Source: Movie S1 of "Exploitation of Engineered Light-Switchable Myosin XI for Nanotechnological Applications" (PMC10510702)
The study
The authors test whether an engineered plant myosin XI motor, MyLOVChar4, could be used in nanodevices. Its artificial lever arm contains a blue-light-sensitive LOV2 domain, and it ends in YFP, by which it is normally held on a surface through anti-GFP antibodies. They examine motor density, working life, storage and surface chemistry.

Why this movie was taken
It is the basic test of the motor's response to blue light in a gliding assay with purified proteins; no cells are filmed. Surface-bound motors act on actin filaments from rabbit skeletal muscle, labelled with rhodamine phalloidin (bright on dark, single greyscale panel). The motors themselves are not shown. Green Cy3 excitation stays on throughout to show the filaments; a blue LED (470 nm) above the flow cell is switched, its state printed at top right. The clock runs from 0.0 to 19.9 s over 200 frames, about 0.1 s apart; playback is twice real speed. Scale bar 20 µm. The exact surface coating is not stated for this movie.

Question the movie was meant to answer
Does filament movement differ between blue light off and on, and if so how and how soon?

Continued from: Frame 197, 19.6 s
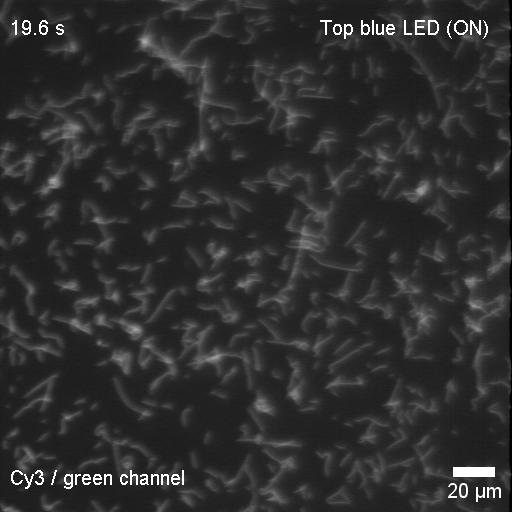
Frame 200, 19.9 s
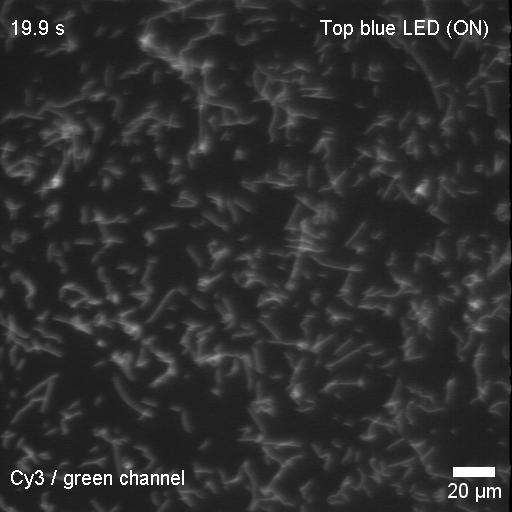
The lit motors are still moving actin quickly as the recording ends, after about ten seconds of blue light and without a stall or shared reversal. Even in 0.3 s they break a contact: the held upright filament right of centre loses the actin at its foot, and a gap opens above the filaments there, which settle into a separate arch. This again suggests neighbouring filaments sliding apart, although severing cannot be excluded.

The cross-bars on that filament persist almost unchanged, so they are probably real actin, either crossing filaments or folds of a buckled one. Left of the bright streak below centre, diagonal filaments shift into a curved path leading into it, while the upright pair and the straight filament above right stay held.

The interval is too short for a new speed of its own, but the lit pace just before it, with a median of 7 to 8 µm/s against 2.5 µm/s in the dark, has not fallen back. Blue light has therefore made a motor that was already running run nearly three times faster.

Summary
Purified MyLOVChar4 motors, held unseen on a surface, use ATP to push phalloidin-stabilised actin filaments along their own axes. The motors work slowly without blue light: from 0 to 9.9 s, steadily gliding filaments move at a median of about 2.5 µm/s with no drift in pace, and over 40% of trackable filaments move less than 1 µm/s. Blue light comes on at 10.0 s. Within 0.2 to 0.3 s movement quickens across the whole field. It is twice as fast by about 11.5 s, about 2.6 times by 13 s and close to three times near 16 s, when gliding filaments reach a median of 6 to 8 µm/s and the fastest tenth about 12 µm/s. The faster gliding lasts to 19.9 s, at about 2.6 to 2.7 times the dark pace near the end. Filaments keep their headings through the switch and are not released in bulk. Many stay pinned in both states, including the curved and upright ones right of centre and the V at lower left.

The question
The movie answers this clearly: movement differs, and blue light raises speed nearly threefold without starting motility from rest or reversing it. Onset takes 0.2 to 0.3 s, and the rise follows a time constant of about 1.4 s. In other work oat LOV2's Jα helix unfolds in about 0.13 ms (PMC11324726), so the slow rise is not the helix itself. It probably reflects how fast LED photons convert the motors, with slow, unconverted motors holding back each filament meanwhile. The changed lever arm may give a longer stroke, a faster cycle or less drag; gliding speed cannot tell these apart. The movie has no return to darkness, so reversibility is untested, and no light-insensitive motor to exclude warming by the LED.

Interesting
1. The speed rises smoothly rather than in a jump. If photon supply sets this pace, brighter light should shorten the 1.4 s rise in proportion; if mixing of slow and fast motors matters, speed should lag behind the converted fraction. Because oat LOV2 reverts with a half-time near 29 s (PMC8086140), the fast state might linger in the dark. I am sure of the slow rise, less of its cause. Varying LED power and adding dark periods would test it.

2. One short isolated filament right of the lower-left node coils into a ring about 4 to 5 µm across at 3.4 s, opens, and coils again at 7.2 s without leaving its spot. It is probably held at one point while dark-state motors swing the rest, as in simulations of pinned filaments, which rotate or beat (PMC12056559). Chara corallina myosin XI also steers free actin round curves (PMC12867714), but free filaments here show only a weak turning bias, so holding explains the ring better. End-labelled filaments would show where the hold lies.

3. Light makes motors faster without freeing most held actin: the same straight filaments persist before and after the switch while free actin streams past. Their holds therefore probably involve inactive motors or sticking rather than slow dark-state motors. Persistence is clear, cause uncertain. Varying the active-motor fraction and surface blocking would test this.

